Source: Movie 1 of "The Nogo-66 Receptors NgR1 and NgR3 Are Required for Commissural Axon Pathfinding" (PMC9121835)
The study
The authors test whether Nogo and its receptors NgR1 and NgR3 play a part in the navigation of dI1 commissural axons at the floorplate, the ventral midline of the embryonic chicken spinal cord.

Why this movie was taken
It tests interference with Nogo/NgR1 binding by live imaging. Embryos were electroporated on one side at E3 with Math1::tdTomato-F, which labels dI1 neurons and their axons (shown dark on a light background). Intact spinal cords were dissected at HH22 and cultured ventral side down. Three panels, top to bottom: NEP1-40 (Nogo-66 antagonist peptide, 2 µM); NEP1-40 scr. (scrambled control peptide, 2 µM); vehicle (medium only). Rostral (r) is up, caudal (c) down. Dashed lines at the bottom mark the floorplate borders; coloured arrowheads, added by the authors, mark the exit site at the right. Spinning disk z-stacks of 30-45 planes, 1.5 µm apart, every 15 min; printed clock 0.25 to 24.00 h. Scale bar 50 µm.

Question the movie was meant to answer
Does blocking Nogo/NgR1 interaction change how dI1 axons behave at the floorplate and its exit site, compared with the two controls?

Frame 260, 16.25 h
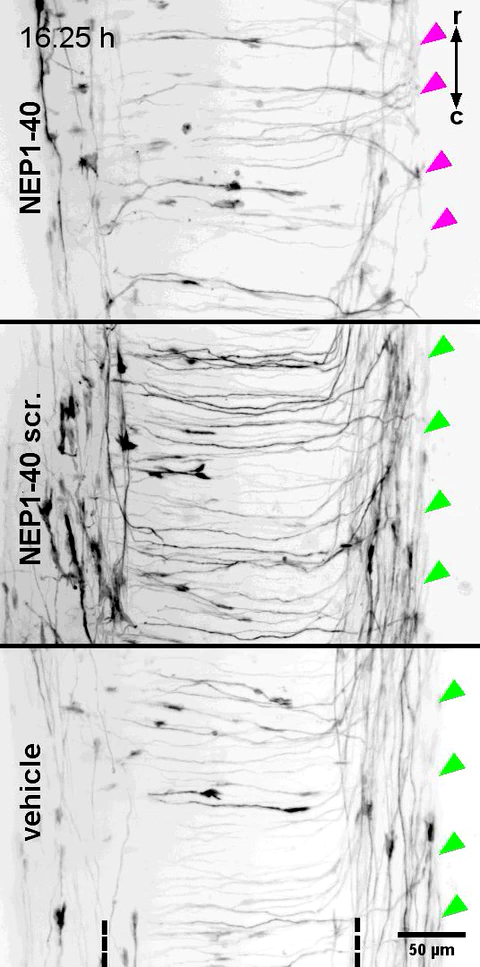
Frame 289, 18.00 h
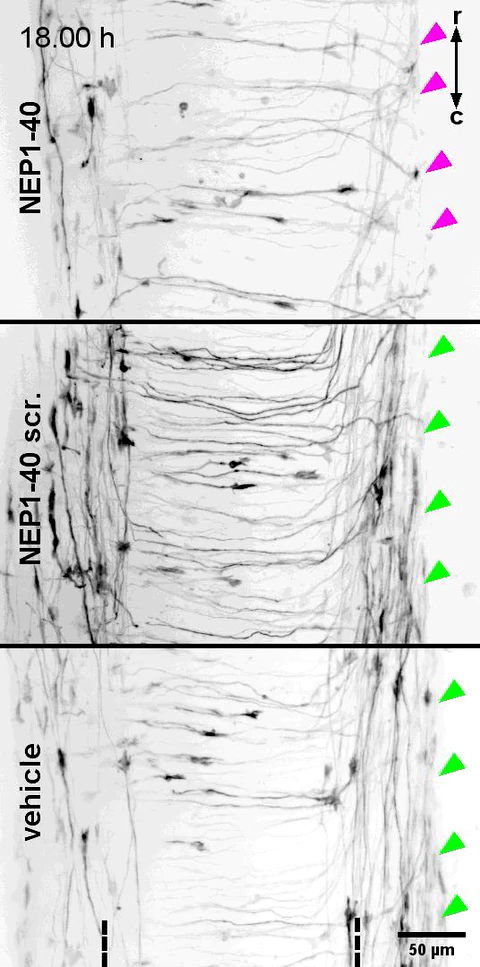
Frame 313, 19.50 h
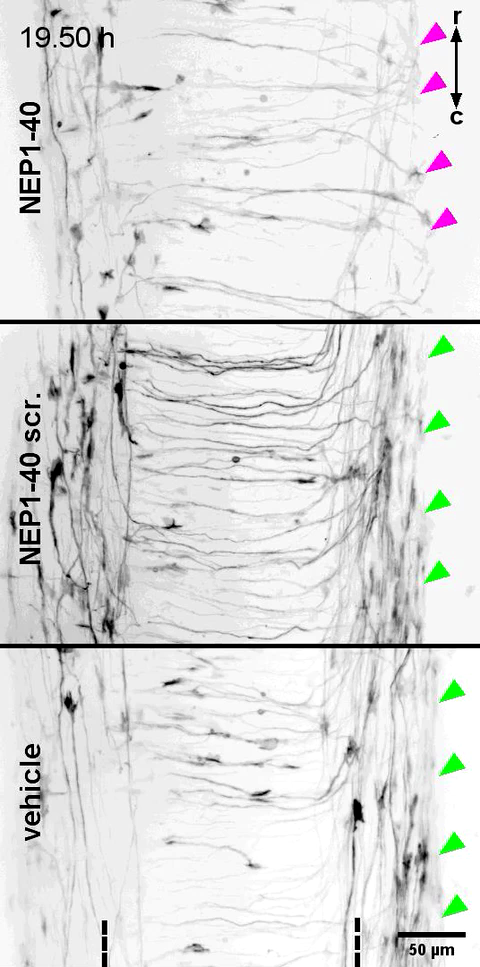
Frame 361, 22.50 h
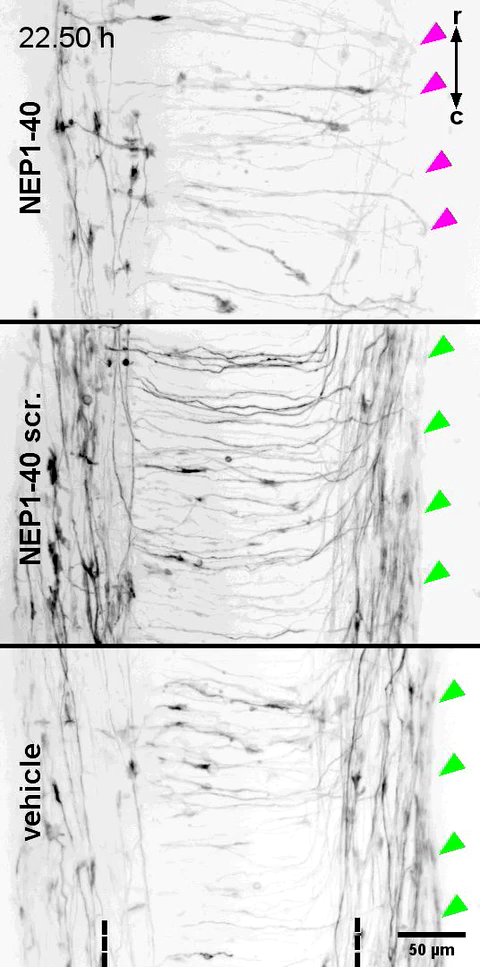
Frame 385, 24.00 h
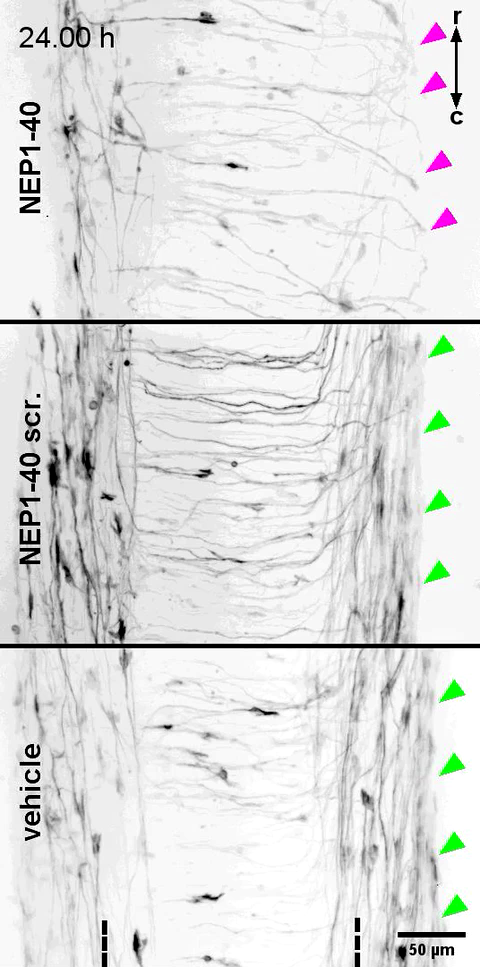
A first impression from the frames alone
Caudal exit errors under NEP1-40 are concentrated late, after earlier axons in the same cord turned rostrally. Seen: an axon with a smooth rostral bend at 5.75 h, isolated caudal arcs at 9-16 h, then several arcs after 18 h, including two neighbours that crossed side by side and both went caudally by 24 h. Control commissures still mostly bend rostrally at 24 h. Known: in untreated cords almost all dI1 axons turn rostrally. Inference: the block may need hours to take effect, later-arriving axons may depend more on Nogo/NgR1, or errors may accumulate through following. A constant-strength block acting on equivalent axons would not predict this timing.

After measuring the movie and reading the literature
Blocked Nogo signalling misroutes mainly the later axons
In one NEP1-40-treated spinal cord, 12 of 14 scored nerve fibres leaving the midline in the first 13 hours turned correctly towards the head but only 2 of 11 did so afterwards; a second treated movie also starts correctly but goes wrong within 4-6 hours, so a delay is seen but not a fixed late onset, and its cause is untested.

The decisive tests cannot be run here: timed peptide addition, wash-out, and arrival-time scoring of all treated embryos. The one other treated movie shows the delay but not the late hour.

In Movie 1 the first reader's timing is right. The first axons to leave the floorplate under NEP1-40 turn rostrally between 2.5 and 6.5 h. Two early exceptions occur, a thick axon at 6-9 h and an oblique one at 10-12 h. In my unblinded tally 12 of 14 exits before about 12.75 h were rostral, but only 2 of 11 from 13 h, and none after 18 h. In the late controls every clear case was rostral, 8 of 8 in vehicle and 4 of 4 in part of the scrambled panel, with at least three unresolved, one of them hooked caudally.

An automatic measure agrees. Caudally slanted fibres make up 0.14-0.25 of slanted signal beyond the border from 3 to 15 h, then 0.37, 0.63 and 0.67; controls stay below 0.2. A noisier version using only new signal rises less and already reaches 0.54 at 6-9 h, so early NEP1-40 axons are not fully normal.

A check narrowed one idea. Late fibres slant caudally in the entry half of the floorplate in all three cords, so that slant is not caused by the peptide. By the exit half controls lean rostrally, while NEP1-40 fibres still lean caudally at 21-24 h. Uneven tissue shift was not found. Arcs leave the visible field about 50 um out, so only caudal heading is seen.

Movie 2 starts with rostral exits at 2-3 h but turns caudal from 3.5-5.75 h.

The cause is untested. Crossing and turning take about 7 h, so the first axons began before the block could act on them, but that does not cover the mainly rostral exits at 8-12.75 h. The text puts NgR1 onset in dI1 neurons at HH22, though in Fig 3 strong signal appears only at HH26. Following contributes in two cases. A peculiarity of one sparse cord remains possible.

The paper pools its axons and, in the passages read, does not discuss timing, though Fig 2B marks errors only from 12 h. The same laboratory later reported this kind of delay for cyclopamine: first 4 h normal, 45% aberrant afterwards. This is a new case of a known kind, counted in one cord.

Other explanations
1. Chance or a peculiarity of one sparse cord (25 scored axons, not independent, unblinded). For: Movies 1 and 2 differ in onset; only 3 treated embryos in the paper. Against: p 0.001 to 0.02 and both panel halves agree, but axons of one cord are not replicates. About 25%.

2. Followers copying misrouted axons. For: the axon at 12.5-15 h retraces the path laid at 10.25-12 h, and a 22-24 h axon runs along it again. Against: late arcs at y 45, 190, 215 and 90 have no visible leader. A contributor; about 15% as main cause.

3. Culture ageing or distortion. For: caudal slant in the entry half grows in all three panels, so part of the late slant is not due to the peptide; late signal is dim. Against: left, middle and right strips shift caudally alike (10, 7, 8 px), and age-matched controls still exit rostrally. Ageing may combine with the block. About 12%.

4. Censoring: late axons had little time to correct. For: a vehicle axon hooked caudally at 5-6 h and was rostral by 7-7.5 h. Against: NEP1-40 arcs of 18.75-20.5 h stayed caudal for 3.5 h or more. It applies to the 22-24 h axons only; about 3%.

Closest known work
PMC11423920 (opened, passages), nearest: same laboratory, chicken dI1 axons, same live assay; exits in the first 4 h of cyclopamine normal, axons already in the floorplate turn normally, 45% aberrant at 4-24 h. Same: delayed exit errors under a bath blocker. Different: Smo/Shh, and a split at 4 h.
What is left as new: that the NEP1-40 errors also follow a delay, seen in 2 movies, and that in one cord they become the majority only after about 13-18 h.
PMC9121835 (source, opened, passages): same data, pooled.
PMC8248161 (opened, passages): untreated cords 98% rostral, 2% caudal; crossing 5.6 h plus 1.4 h.
PMC3639936 (opened, passages): accelerated dI1 axons turn caudally; there it is faster growth that errs.
PMC10617602 (opened, passages): caudal and failed turns after Cables1 silencing; no time split seen.
PMC5779225 (abstract only): randomised turning.

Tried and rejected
Claim that a caudal slant inside the floorplate is special to NEP1-40: narrowed, since the entry half slants caudally late in all panels; the difference is in the exit half at 21-24 h only. New-signal orientation inside the floorplate: controls 0.40-0.85, not specific. Growth-cone motion by cross-correlation: NEP1-40 rostral/caudal ratio fell to 0.5 at 21-24 h, but the vehicle peak sat at the search limit, so not used. New-signal exit measure peaks at 0.54 at 6-9 h, so early NEP1-40 is already above controls there. 0-3 h bin dropped as nearly empty. Shear tested, not found. Blinded scoring, long caudal growth and timed peptide addition could not be tested.

